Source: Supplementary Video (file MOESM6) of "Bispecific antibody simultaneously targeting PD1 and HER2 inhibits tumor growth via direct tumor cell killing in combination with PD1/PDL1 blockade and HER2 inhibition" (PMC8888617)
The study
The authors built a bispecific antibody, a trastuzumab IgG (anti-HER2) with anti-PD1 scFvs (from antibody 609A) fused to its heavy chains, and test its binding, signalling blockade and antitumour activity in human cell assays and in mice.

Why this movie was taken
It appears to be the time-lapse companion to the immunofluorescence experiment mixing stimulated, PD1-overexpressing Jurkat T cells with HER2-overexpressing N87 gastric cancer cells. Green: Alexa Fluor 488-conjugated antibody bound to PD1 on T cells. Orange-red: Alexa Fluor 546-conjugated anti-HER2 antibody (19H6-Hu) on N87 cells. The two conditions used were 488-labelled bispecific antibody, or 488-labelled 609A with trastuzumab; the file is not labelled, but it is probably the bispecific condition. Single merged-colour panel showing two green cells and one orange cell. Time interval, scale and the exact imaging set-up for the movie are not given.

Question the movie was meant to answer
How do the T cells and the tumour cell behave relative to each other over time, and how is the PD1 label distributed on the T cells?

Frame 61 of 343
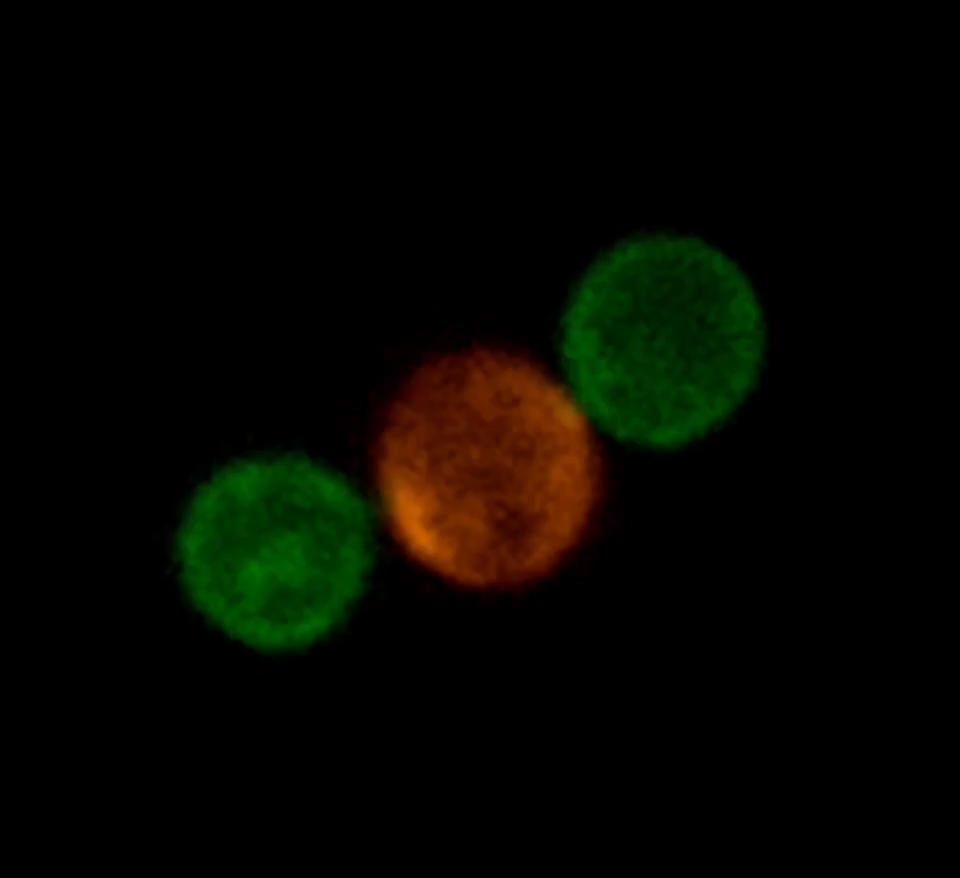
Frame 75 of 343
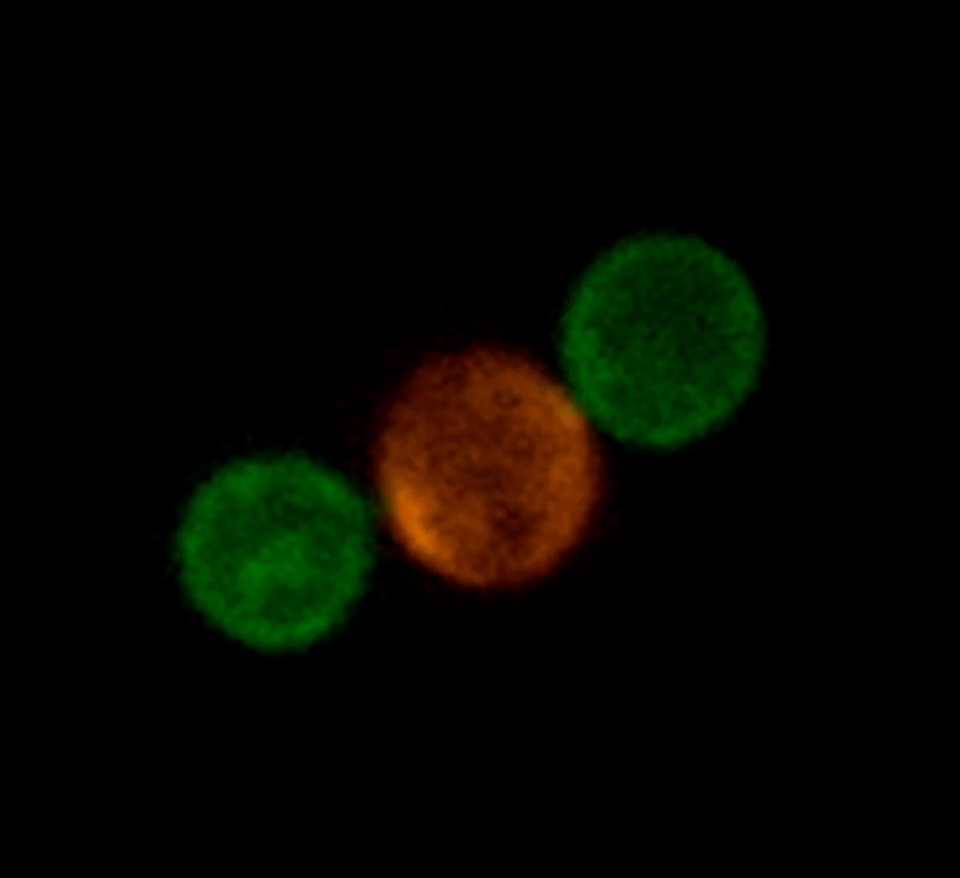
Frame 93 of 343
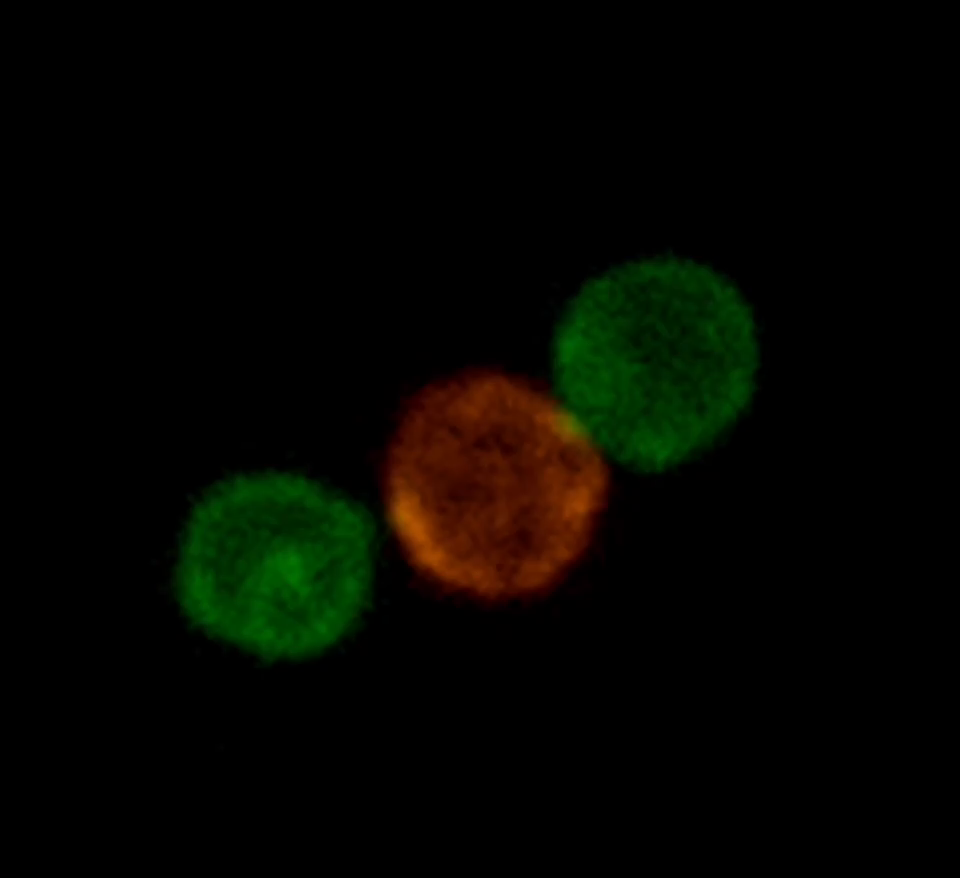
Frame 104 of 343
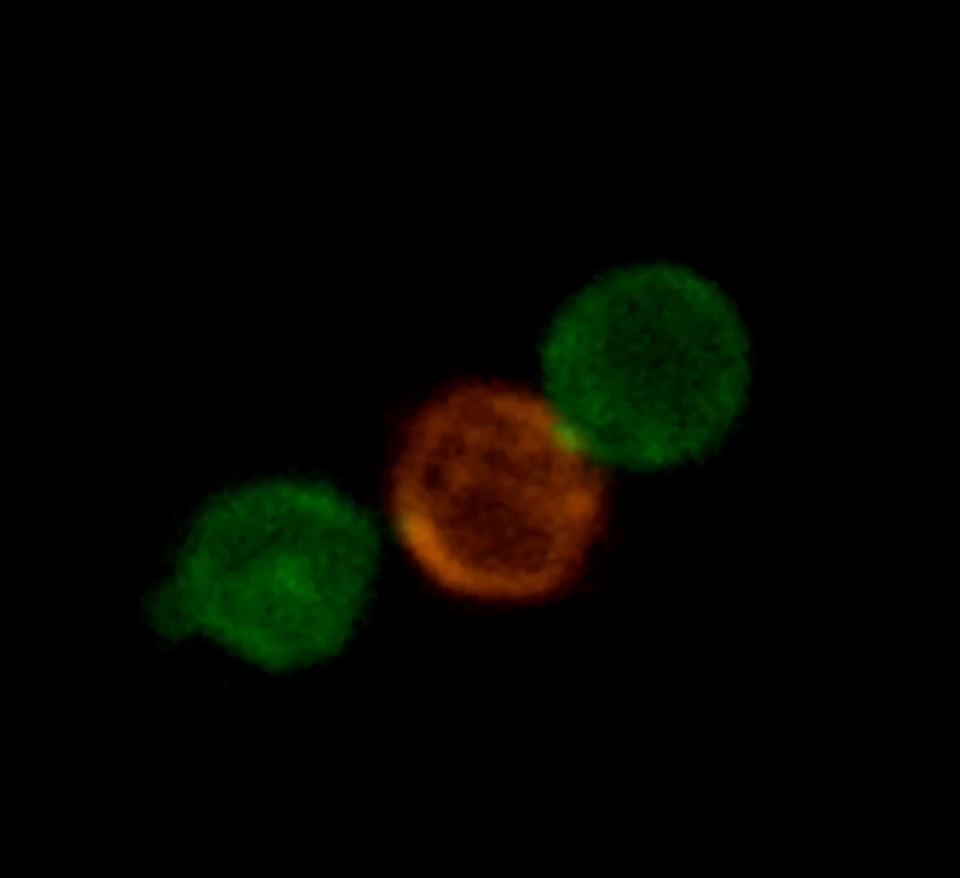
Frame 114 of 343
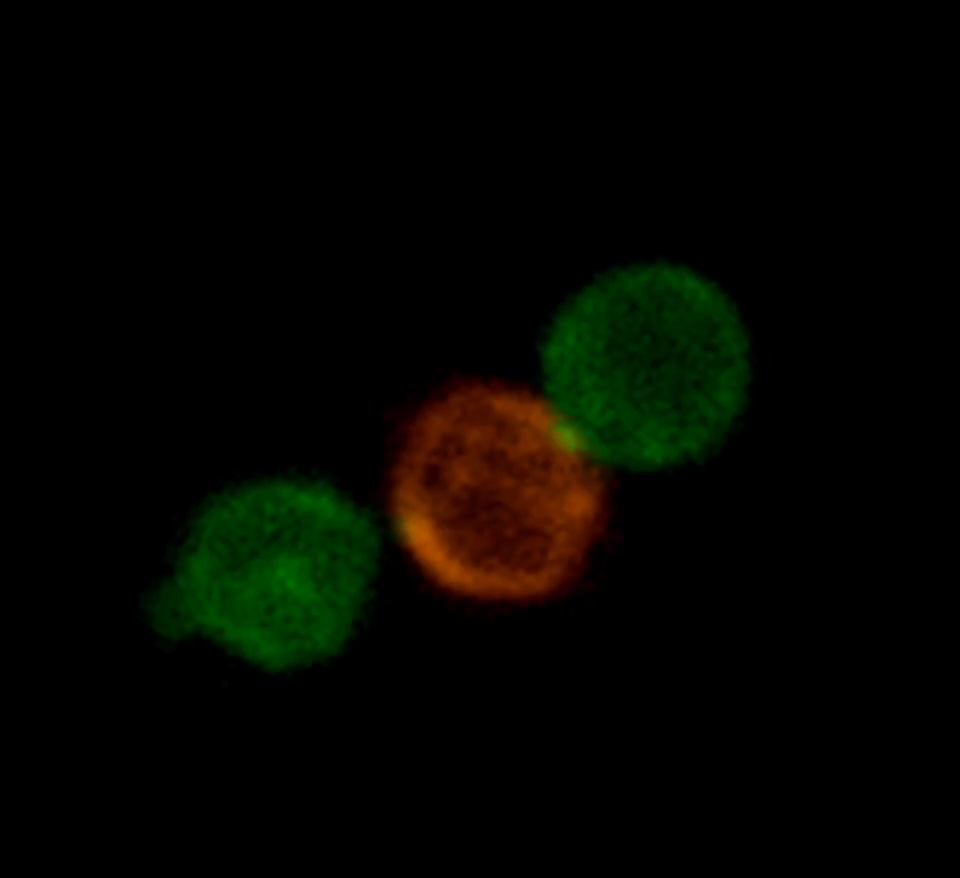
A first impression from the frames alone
A PD1-labelled mark on the tumour edge precedes re-attachment and becomes the seed of the second contact. Seen: faint PD1 label appears on the tumour edge at the first touch or near-touch (frames 48-75). It remains after a dark gap reopens (77-128), brightens sharply in one step (128 to 134), and becomes continuous with the T cell at 162. It sits at about the same angular position on the N87 cell throughout, close to where the later band grows. Nearby surface that is equally rich in HER2 lacks it. Inference: the T cell may have stayed connected by a thin membrane nanotube that later pulled it back. Alternatively, it left PD1-bearing membrane or antibody behind (trogocytosis-like transfer), which then acted as a sticky docking site. The sharp brightening while the gap looks open would require delivery along a tether, a second tip contact, or a focus change. Tether-guided return would be a way for a bispecific to make a failed encounter reversible.

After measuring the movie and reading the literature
Small labelled touch-point seeds a T-cell contact
In one of seven contacts viewed, a faint patch of PD1-antibody label sat on the tumour cell where a T cell had nearly touched it, persisted while the gap widened slightly, then brightened and spread into the final contact; whether the cells had truly separated cannot be told.

A Jurkat T cell beside an N87 tumour cell seems to leave a PD1-label mark on the tumour edge, move off, and come back to it. The mark is real; the departure mostly is not; and what held or recalled the cell cannot be told. This is one event, in 1 of 7 contacts viewed.

The test that the tether idea needs, membrane continuity across the gap, cannot be run on this movie. The nearest test went against a visible tether: adding the blur of the T cell to the blur of the mark predicts as much green in the gap as is seen in t3-t8, or more. An excess over other directions at t5-t6 needs no strand once the mark's own blur is added. The model over-predicts, so a faint strand is not excluded.

The movie holds 23 real images. After removing the green that orange carries on the display, green remains at one part of the rim: 3 units at first, 16-21 at the near-touch, 27-28 just before the jump, 98 in the next image, above 110 once joined; the rest of the rim stays near zero through t9. Halo models fitted on t1-t4 under-predict it in 4 of 4 images t5-t8, narrowly at t5. One brighter T cell in MOESM8, before contact, adds only about 4 units. The jump is local, since the other contact barely changed.

The "dark gap" is unsafe, because an offset of about 28 hides faint green between the cells. The centres parted by only 11 pixels, 5% of a cell diameter, while the tumour outline shrank by 8 pixels in radius and moved toward the other T cell. The mark's constant angle simply follows the T cell's direction.

I give about 50% to a small contact that persisted unseen, as a thin protrusion or out of plane, then spread. A deposited docking patch, repeated brief touches, and blur or focus remain. The role of the bispecific is inferred: Supplementary Fig. S4 labels scenes matching all three movies as BsAb, so no control movie is available.

The paper reports the finished contacts (Fig. 5d, S4c) and their absence with 609A plus trastuzumab, not how they start. The nearest opened paper, PMC12265740, describes protrusion-first receptor clustering in HER2-CAR T cells (abstract). What is left as new is small: a labelled point that outlasts a slight widening of one gap.

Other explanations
1. Deposited PD1/antibody/membrane patch later used as docking site (about 22%). For: label stays on the tumour side and no strand beyond blur is needed. Against: no real departure, no membrane or independent PD1 marker, place on the surface not shown fixed.
2. Repeated brief touches between images, including a second tip contact at t9 (about 18%). For: only 23 images, interval unknown, the cell extends protrusions at frames 41 and 104, stepwise jump. Against: label is present in every image t3-t8.
3. Blur, focus change and display arithmetic as the whole explanation (about 10%). For: t1-t4 values follow gap width; tumour outline and edge sharpness vary. Against: halo models under-predict t5-t8, the other contact has no step at t9, and a roughly twofold brighter T cell in MOESM8 at comparable distance gives about 4.
4. Orange-to-green bleed alone: rejected by unmixing.

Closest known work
Nearest: PMC12265740 (opened; only the abstract was available): HER2-CAR T cells on HER2+ breast cancer cells cluster receptors rapidly in protrusions at first contact. Same: small first contact grows to a synapse against HER2. Differs: CAR, no PD1 bispecific; no gap or re-attachment in the abstract.
PMC8888617 (source, opened): finished PD1 synapse only.
PMC6128830 (opened, passages): T cells form multiple bridges and leave microvillus particles on antigen-presenting cells; TCR-driven.
PMC11031382 (opened, passages): antibody-enhanced transfer by CD32+ nanoprotrusions that deposit patches conferring adhesion; closest to the docking-site idea, different cells and receptor.
PMC10602533 (opened, passages): another PD-1/Her2 bispecific, crosslinks cells; no such dynamics in the passages read.
Left as new: one PD1xHER2 contact whose labelled point outlasts a slight widening of the gap.

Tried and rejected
Visible tether: my first reading. The facing gap exceeds every off-axis window at t5-t6 at all four distances, at t7 only at 12-15 px and at t8 only at 15 px, near the mark, and not at t0-t2 or t4. The two-blur sum then matches or exceeds the observed values in t3-t8, so a strand is not supported. That model over-predicts in several images (t3, t4 by about twofold), so it does not exclude a faint strand. At a matched gap of 11-12 px, minimum green at t1 (12.5) equals t5-t6 (10.6-15.2), also against a strand specific to the later period.
Raw G/R ratio: confounded by the display offset. Automatic gap measurement in other movies failed (2-5 px everywhere); not used. Transfer of the t8 facing-edge label into the mark: too noisy.

